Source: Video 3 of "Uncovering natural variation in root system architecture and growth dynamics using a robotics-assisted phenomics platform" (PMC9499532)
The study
The authors automate GLO-Roots, a luminescence imaging system for roots in soil, with a robot (GLO-Bot). They follow root system architecture over time in Arabidopsis thaliana accessions from different places.

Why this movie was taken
It shows the 93-accession diversity panel (mostly Swedish, plus accessions from extreme environments). Plants carry the ProUBQ10:LUC2o luciferase reporter, so roots glow after luciferin watering (every 6 days). They grew in thin, soil-filled 15 x 30 cm rhizotrons, well watered, long days, 22/18°C. Layout: 96 panels, 12 columns by 8 rows, each labelled with its accession; four are Col-0 controls. The matching figure overlays six replicate root systems per accession, colour marking the replicate, not a tissue or root type; the movie appears to do the same. Printed clock: days after sowing (DAS), 14 to 28; imaging was every other day, so how the many movie frames were made is unsure. Older roots lose signal, so the processing adds earlier days to later ones. No scale bar is identified; the yellow vertical lines are unexplained.

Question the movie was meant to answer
How do root systems of different accessions develop over time, and how do they compare?

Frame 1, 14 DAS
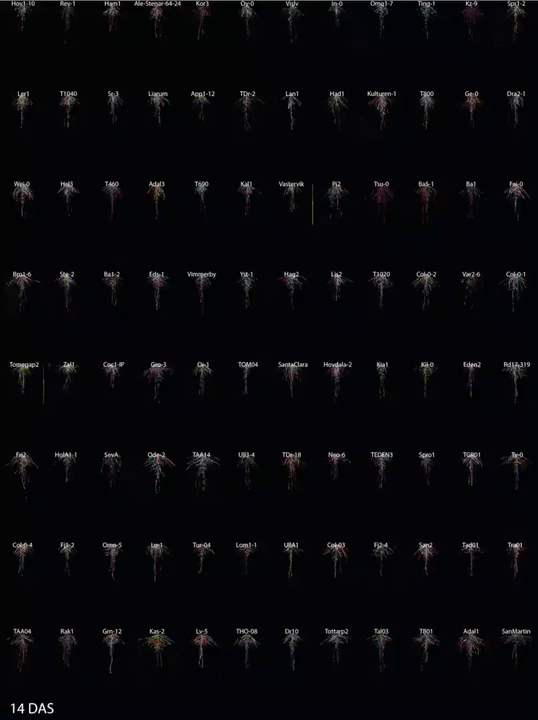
Each panel holds the root systems of one Arabidopsis accession, apparently six replicate plants overlaid. In this species, a single primary root formed in the embryo grows down from its tip meristem. Behind the tip, auxin-primed pericycle cells found lateral roots, so the oldest branches lie nearest the shoot. Laterals emerge at a shallow angle and hold or gradually steepen it as gravity sensing in the root cap is balanced against an auxin-dependent anti-gravitropic offset. Rooting depth and spread therefore depend on tip growth, branching and angle, all of which can vary genetically. ProUBQ10 drives luciferase broadly, and light also requires luciferin, ATP and oxygen, so the signal reports living, supplied root rather than a particular cell type. With water plentiful, the experiment asks how inherited differences shape these systems over two weeks.

At 14 DAS, the plants have already established a primary axis and a first set of laterals: most panels show a steep central root with branches clustered in its upper part, giving a tapering outline. Accessions already differ. TAA14 and Ode-2 spread wide laterals, whereas UllA1 and Lom1-1 are narrower and dominated by the vertical axis. Broken traces probably reflect uneven signal or soil cover, not severed roots. Replicate variation also contributes to each outline, so accession rankings remain tentative.

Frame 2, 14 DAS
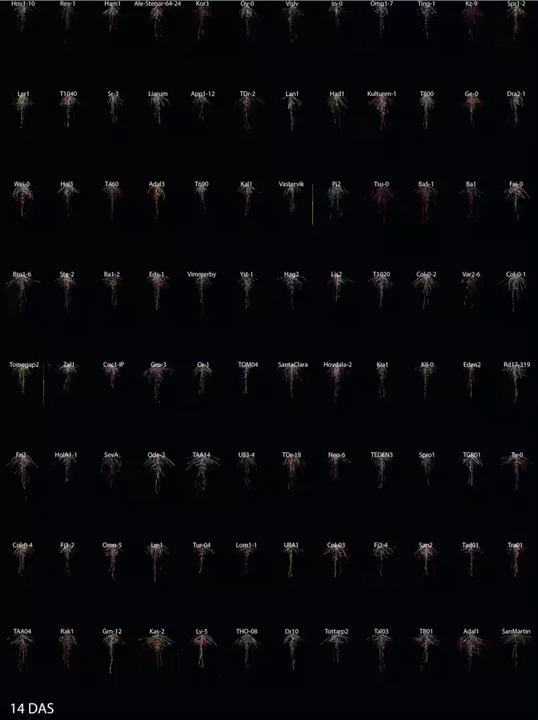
The root systems show no new growth here: in every accession the primary axes reach the same depth and the laterals keep the same number, spread and angle, while the clock stays at 14 DAS. This is most likely the same imaging day shown again, so it does not mean the roots have paused. Arabidopsis primary roots in other studies commonly extend by millimetres to more than a centimetre a day, and the plants were imaged only every other day, so real growth should appear when the clock advances.

Even the gaps along the axes of Gro-3 and TAA14 are unchanged, so this interval cannot test whether they come from uneven luciferase signal or soil cover. The accession contrasts, such as broad TAA14 against narrow TOM04, remain a starting point: they reflect growth and branching before day 14 and say nothing yet about differences in rate.

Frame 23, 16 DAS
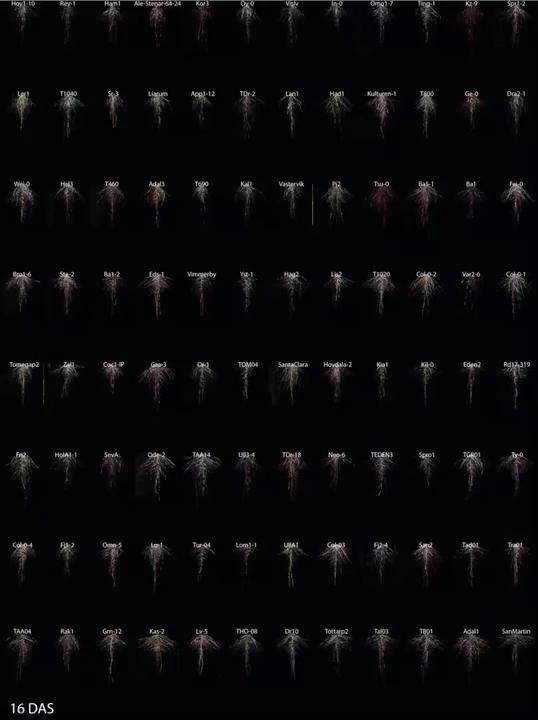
Both root axes and laterals have lengthened over these two days, so the systems deepen and widen together. In Lø-1, TAA14 and Col-03 the central axes reach further down, while laterals extend outward in Ode-2 and UllA1. Underneath, tip meristems are probably supplying cells that expand in the elongation zone, fuelled by sugar from the growing rosette. Existing laterals account for much of the added spread; denser branching in TAA14 may include newly emerged ones, but overlaid replicates prevent a count.

The response is uneven: Lø-1 gains more depth than Ode-2, and Var2-6 changes little. UllA1 is no longer as narrow as I described, because its upper laterals have spread, so its 14 DAS outline partly reflected developmental stage. Several gaps in TAA14 and Gro-3 have filled, which supports patchy detection over severed roots, although adding earlier days' images also helps join traces.

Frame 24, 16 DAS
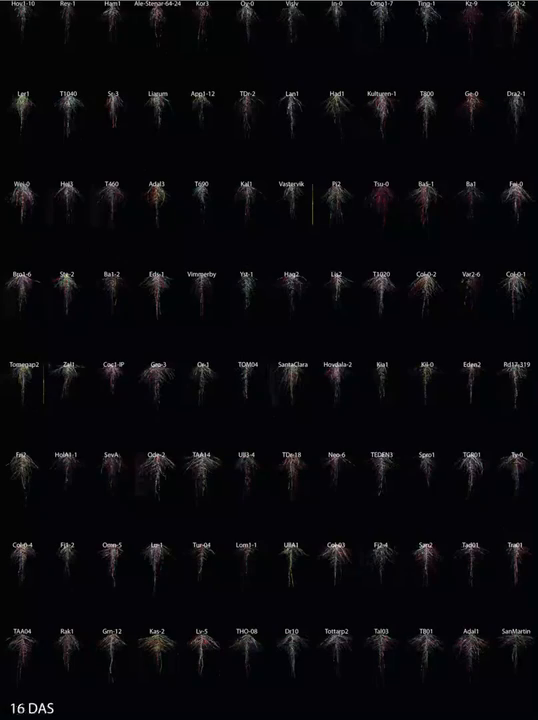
The root systems do not visibly grow over this interval: axes and laterals in TAA14, TEDEN3 and Neo-6 end at the same points, no new branches appear, and the clock stays at 16 DAS. As at 14 DAS, this is probably one imaging day held on screen, so it says nothing about whether tips slowed or new laterals stalled.

The held state does show that accessions combine depth and spread differently. TOM04 and Kil-0 keep their laterals close to a steep axis, while TAA14 pairs a deep axis with long, shallow upper laterals, and Spro1 is both short and narrow. Narrowness could come from steeper lateral set-point angles, shorter laterals or fewer of them, and shortness from slow tip growth or late germination. Later days should help separate delayed development from a lasting difference in form.

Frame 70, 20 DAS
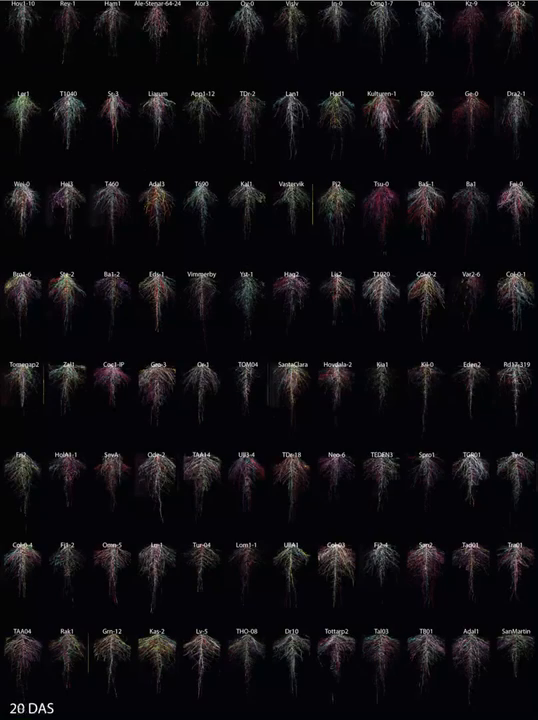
The root systems shift here from sparse branching toward fuller networks, because many lateral tips elongate while the primary axes keep descending. The gain is uneven in time: in a typical accession the detected root area grows about twice as much from 18 to 20 DAS as from 16 to 18 DAS. Added sugar from enlarging rosettes could support more active meristems, but so widespread a jump may also include better detection if luciferin was re-supplied, since new signal appears near the shoot as well as at the tips, as in Hag2, Lis2 and Ba1. In Col-0-2 and T1020, outer laterals slope downward into a dome. In other work, Arabidopsis laterals hold their angle for a plateau phase and then bend down a second time (PMC5979548), which would give this outline.

Lateral spread already meets a limit: about half the accessions span the full panel width by 20 DAS, and the crowns of TAA14 and Kas-2 end along straight margins, probably the rhizotron sides or image crop.

Accessions diverge in where growth goes: Kil-0's axis deepens strongly under a faint crown, Coc1-IP broadens but stays shallow, and TOM04 stays narrower than other accessions typically were at the same depth, which makes simple delay a less likely explanation for its form. Spro1, which I called short and narrow, has deepened and spread, so its earlier form probably reflected a later start or weak signal. Var2-6 remains sparse.

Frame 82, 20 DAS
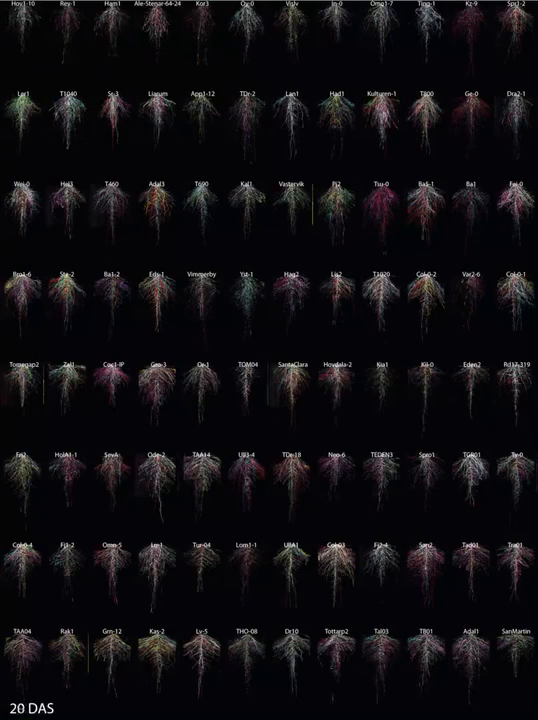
The root systems do not visibly grow over this interval: the primary tips of Ode-2 and TDr-18 and the lateral tips of TAA14 stay where they were, and the clock remains at 20 DAS. As before, this is probably one imaging day held on screen, so it says nothing about growth rate.

The held state does show where branching sits along the axis. Ode-2 carries long laterals above a nearly bare lower axis, the pattern expected when the primary tip outruns the founding, emergence and elongation of laterals behind it. TOM04 instead bears short laterals along much of its axis, so limited lateral elongation probably contributes to its narrow form more than a lack of branches does. The Col-0 control panels, which share one genotype, also differ somewhat in density and outline, so small contrasts between accessions may reflect plant-to-plant or detection differences rather than inheritance.

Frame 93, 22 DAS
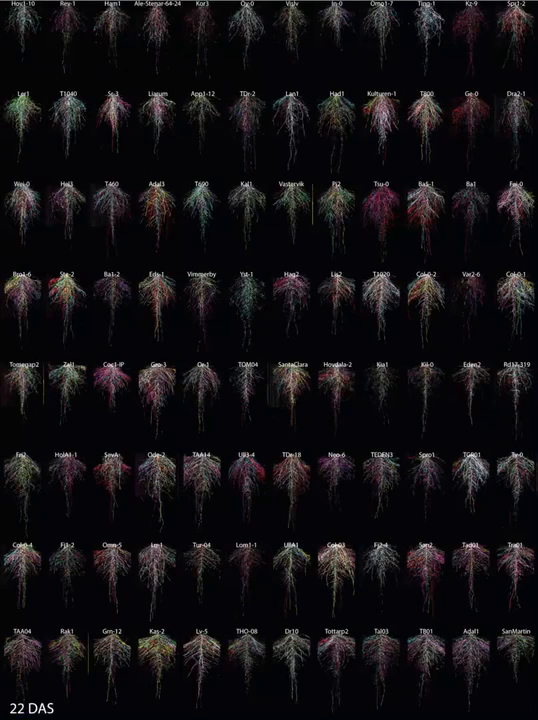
Root systems keep deepening over these two days while their upper zones thicken, so tip meristems remain active in both primary axes and laterals. If the straight-sided crowns mark the 15 cm rhizotron width, the deepest detected root of an accession advances by roughly 4 cm on average, part of which may be faint tips becoming detectable. TAA14, Tur-04 and Lom1-1 push their lowest roots clearly further down, and Ode-2 also deepens while its lower axis stays nearly bare, consistent with branching still lagging behind the tip. In UllA1, several steep, near-parallel roots descend, either replicate primaries or laterals that have turned down.

Most crowns now fill the width that only about half of them spanned at 20 DAS, and TAA14, Kas-2 and Col-03 keep their straight vertical margins, so width becomes a weaker comparison for broad accessions. UllA1's outermost lateral turns sharply downward near that margin and Col-03's curve down beside it, so contact with a wall may add to gravitropic steepening, including in the domes I described earlier. Var2-6, which I called sparse, is filling out, so late growth or weak earlier signal probably contributed.

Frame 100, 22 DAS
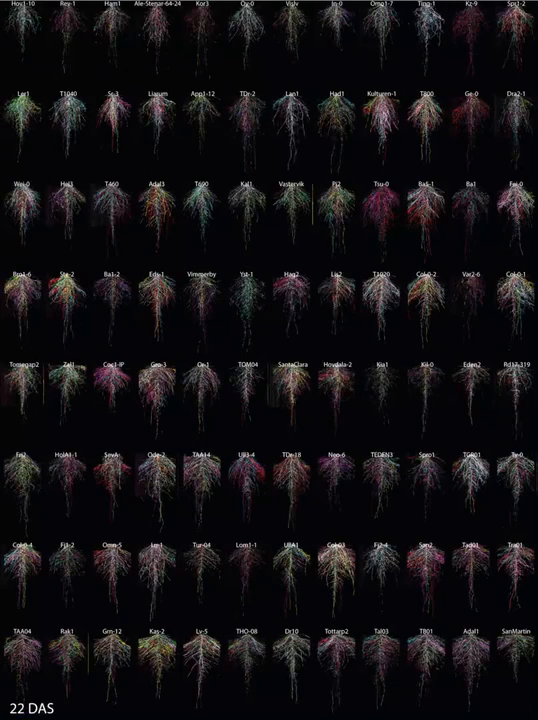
The root systems do not visibly grow over this interval: the deepest roots of Lan1, Had1 and T1020 and the lateral tips of Ba5-1 stay where they were, and the clock remains at 22 DAS. This is probably the same imaging day held on screen, so it is no evidence that meristems have stopped.

The held state does show how much single plants can shape an accession's outline. One replicate appears to dominate Tsu-0, and another supplies many of the long lower laterals of Ba5-1, so vigour, germination time or luciferin supply in one plant could make its accession look denser or wider. Below their branched zones, Lan1, Had1 and Hag2 each show separate, nearly parallel deep roots. These are probably primary axes of different replicates, each following gravity on its own path through the soil, though steep laterals remain possible.

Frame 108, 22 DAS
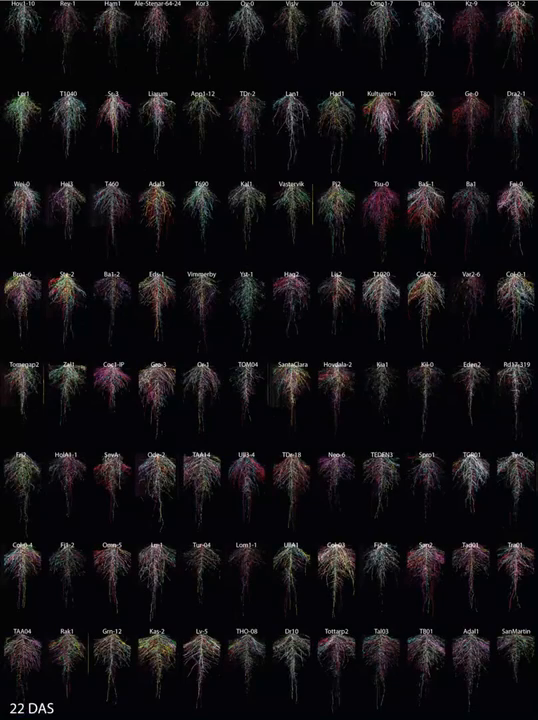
The root systems do not visibly grow over this interval: the deepest roots of Ode-2, Lø-1 and UllA1 and the outer laterals of Col-03 end where they did, and the clock remains at 22 DAS. The same imaging day is probably still on screen, so growth rates cannot be judged.

The held state does show accessions placing their root length at different depths. Coc1-IP and SanMartin concentrate branching near the shoot and reach only about two-thirds of Kil-0's depth, whereas Kil-0 and Eden2 carry a long, thinly branched axis below a sparse, shallow crown. In other work, shallow branching favours capture of phosphate held in topsoil, and deep axes favour access to stored water. Whether these forms reflect adaptation to the home sites is a guess, because these plants were well watered and slow primary tips or late germination could also keep a system shallow.

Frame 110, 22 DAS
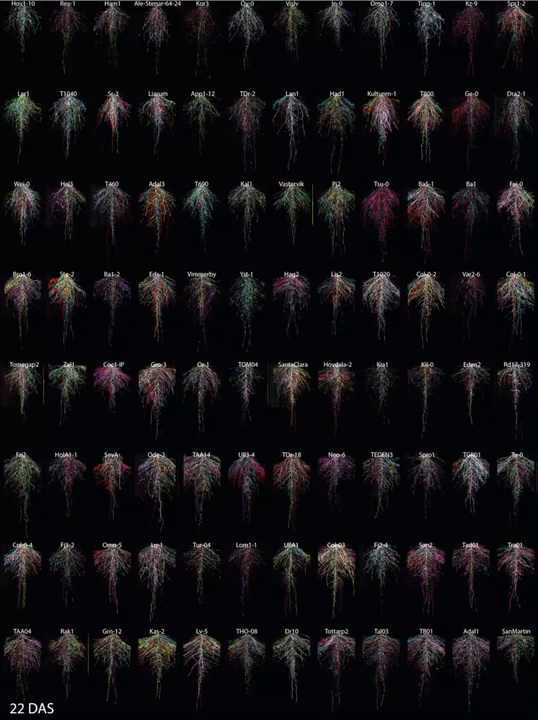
The root systems do not visibly grow over this interval: the deepest roots of Hag2, T1020 and Col-0-2 and the laterals of TDr-18 end where they did, with the clock still at 22 DAS. This is probably the same imaging day held on screen, so it says nothing about meristem activity.

The held state does show that a faint crown need not be a narrow one: Kil-0 carries dim laterals that reach nearly as far sideways as those of Hag2. Luciferase output per length of root depends on reporter expression, luciferin uptake and metabolic state, and thin laterals contain fewer glowing cells. Faint accessions such as Kil-0, Kia1 and Var2-6 may therefore have more root than they show, and their branching is harder to compare than their depth.

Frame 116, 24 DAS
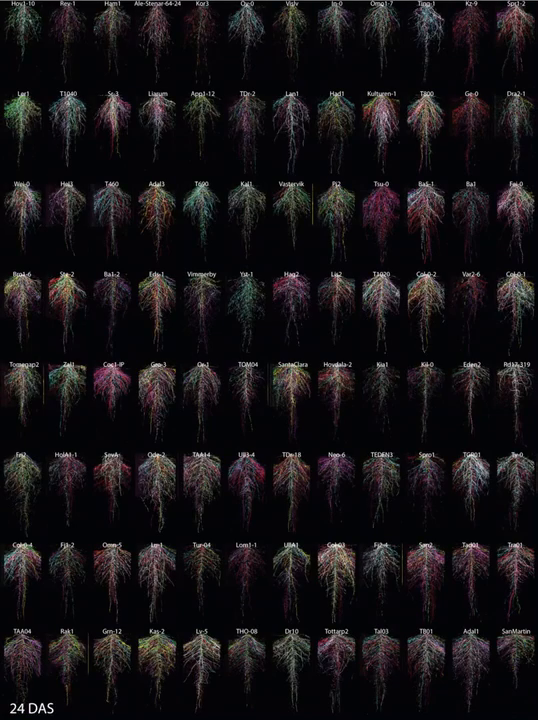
The root systems now split into two groups: most accessions still drive their deepest roots down, while the deepest systems stall and add length mainly by filling in around axes already laid down. In more than half of the panels the lowest detected root advances by about 3 cm or more over these two days, as in T1020 and Tur-04, so primary tips remain active there. Ode-2 and Lø-1 instead advance little. They and roughly 40% of accessions now end at nearly the same depth, about twice the width of the side-clipped crowns, matching a 15 x 30 cm rhizotron. These roots have therefore probably neared the bottom rather than lost meristem activity; in an earlier study with this kind of rhizotron, Col-0 had room for about 21–23 days before reaching sides or bottom (PMC4589753). Depth, like width, now understates the most vigorous accessions.

Branching becomes denser at mid-depth in TDr-18, Tsu-0 and Yst-1, while UllA1 gains signal among its deep, near-parallel roots. Meristems of existing laterals keep extending, and some younger laterals have probably emerged from the pericycle lower on the axis, though growth of slower replicates or better detection could produce the same filling.

Lom1-1, which I called narrow at 14 DAS, has developed a broad crown, so that early form was not a lasting trait; TOM04 stays comparatively narrow.

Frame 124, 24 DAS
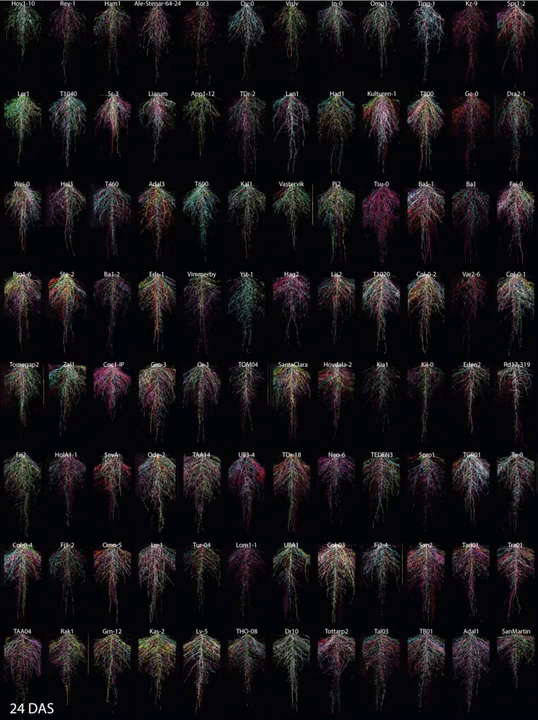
The root systems do not visibly grow over this interval: the deepest roots of Ode-2, TDr-18 and Ull3-4 and the outer laterals of SevA and Gro-3 end where they did, with the clock still at 24 DAS. This is probably the same imaging day held on screen, so it gives no sign that meristems have slowed.

The held state does weaken one reading: much of the dense, shallow crown I described in Coc1-IP carries a single replicate's marking, so it may reflect one vigorous or well-supplied plant more than the accession. In Ull3-4, one replicate's roots similarly stand out along one flank of the crown. In other work, local moisture and nitrate bias where laterals form and how far they elongate, so soil patchiness could make one plant lopsided, although uneven luciferin would look similar. Form shared by several replicates is better evidence of inheritance.

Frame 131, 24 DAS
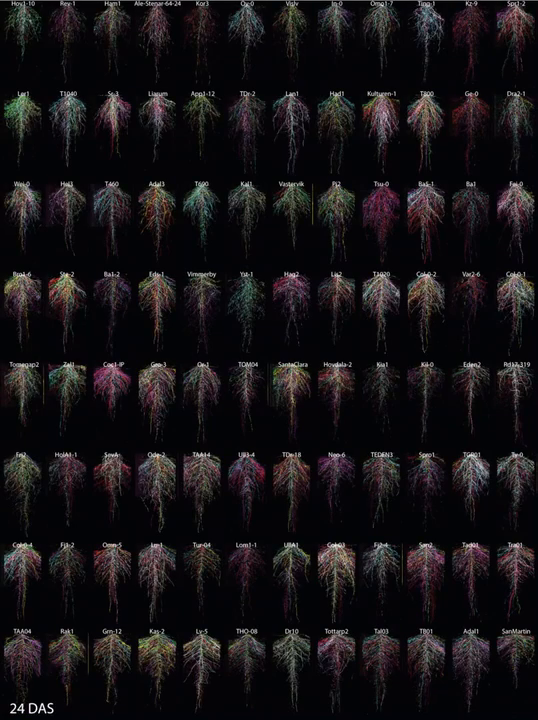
The root systems do not visibly grow over this interval: the deepest roots of Lan1, T1040 and Hag2 and the laterals of Adal3 and Vastervik end where they did, with the clock still at 24 DAS. This is probably the same imaging day held on screen, so it does not show that growth has slowed.

The held state does suggest which features replicates share. In T1040 and T460 the upper central axis blends the markings of several plants, while many laterals keep one plant's marking. Primary roots are strongly gravitropic, so siblings would follow similar vertical paths, though a very bright axis could also look blended. In other work, lateral founder sites arise from a recurring auxin-responsive oscillation near the tip, and bending and local moisture influence which sites develop. Individual lateral positions therefore probably differ even among siblings, making average density, length and angle better measures of an accession than any single branch.

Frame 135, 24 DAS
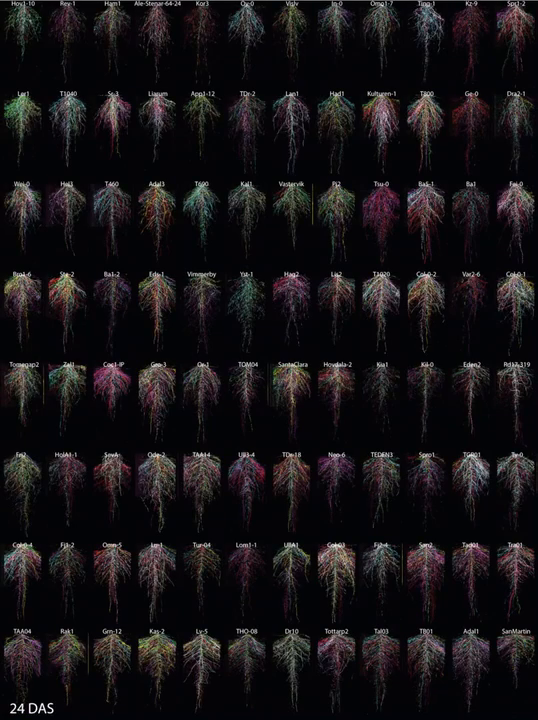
The root systems do not visibly grow over this interval: the deepest roots of T1020, Or-1 and Hag2 and the laterals of Yst-1 and Spro1 end where they did, with the clock still at 24 DAS. This is probably the same imaging day held on screen, so it says nothing about growth rate.

The held state does show that replicates can contribute at different depths. In Vimmerby, one plant's marking is strongest in the shallow crown and another's among the mid-depth laterals. These siblings may have branched at different depths, perhaps because they germinated at different times or met different moisture, though uneven luciferin penetration could look similar. An accession's branching profile may thus combine several plants, none of which has that profile itself. Because earlier days are added in, a lateral that stopped or died would also remain drawn, so the outlines record soil explored more than root still active.

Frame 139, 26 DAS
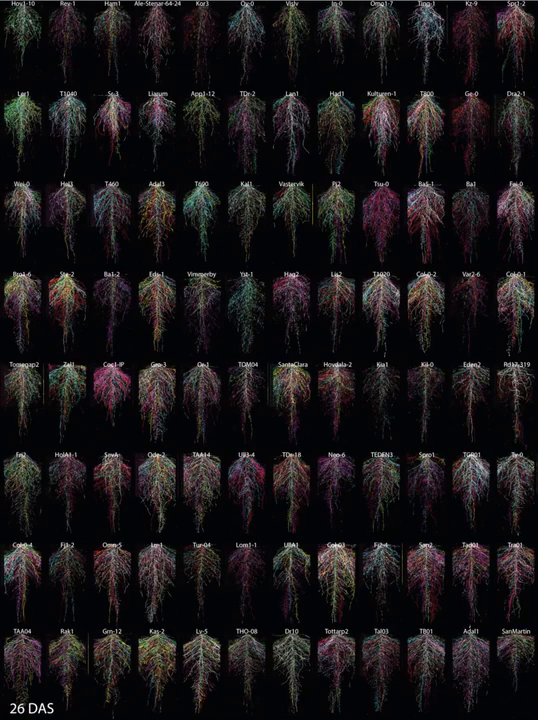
The root systems now branch along axes that were nearly bare: laterals have appeared or become detectable low down, and the root area detected in the lower half of the panels more than doubles. The deepest tips of Ode-2 and Lø-1 barely advance, yet Ode-2's lower axis now carries clear side roots, Lan1's paired deep roots bear short ones, and Lø-1, TAA14 and Gro-3 thicken near the bottom. Across the accessions, low branching typically follows the arrival of the axis at that depth by about four days. This supports branching that lags behind the tip, since lateral primordia take days to divide and push through the overlying tissue.

Obstruction or bending at the rhizotron bottom might promote branching, but systems that had not reached the bottom by 24 DAS gain low branches in about the same proportion, so contact is not needed. Wetter soil low down could also favour it.

The change comes six days after the 20 DAS step, matching the luciferin interval, so fresh substrate may be revealing thin laterals that grew earlier. It is not wholly new, however, because lower-half area also doubled from 22 to 24 DAS.

The response is uneven: Var2-6 stays sparse or dim, while many slower systems reach the bottom only now. Ode-2's bare lower axis was thus a stage, not a lasting accession trait.

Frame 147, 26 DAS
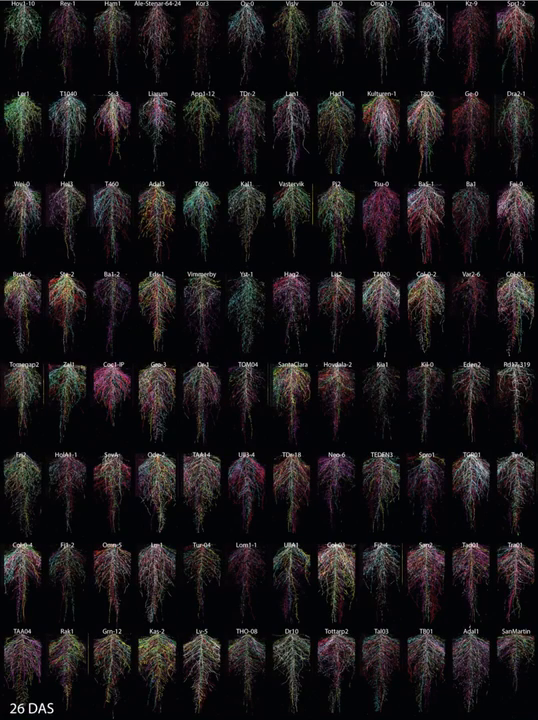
The root systems do not visibly grow over this interval: the deepest roots of TEDEN3, TDr-18 and Kia1 and the outer laterals of SantaClara and Ull3-4 end where they did, with the clock still at 26 DAS. This is probably the same imaging day held on screen, so it cannot show whether the low branching seen at this day's start is continuing.

The held state does show that a few plants can set an accession's depth. In TOM04 the crown mixes several replicates' markings, whereas the two deepest roots each carry a single, different one; in Neo-6 one marking prevails from the crown to the lowest root. Those siblings' primary tips may have started earlier or elongated faster, although deeper roots of the others could simply be too dim to detect. An overlay's lowest point therefore reports its deepest detected plant, not the typical one. Abrupt narrowing below a crown may likewise reflect fewer contributing plants as well as younger, shorter laterals near the tip.

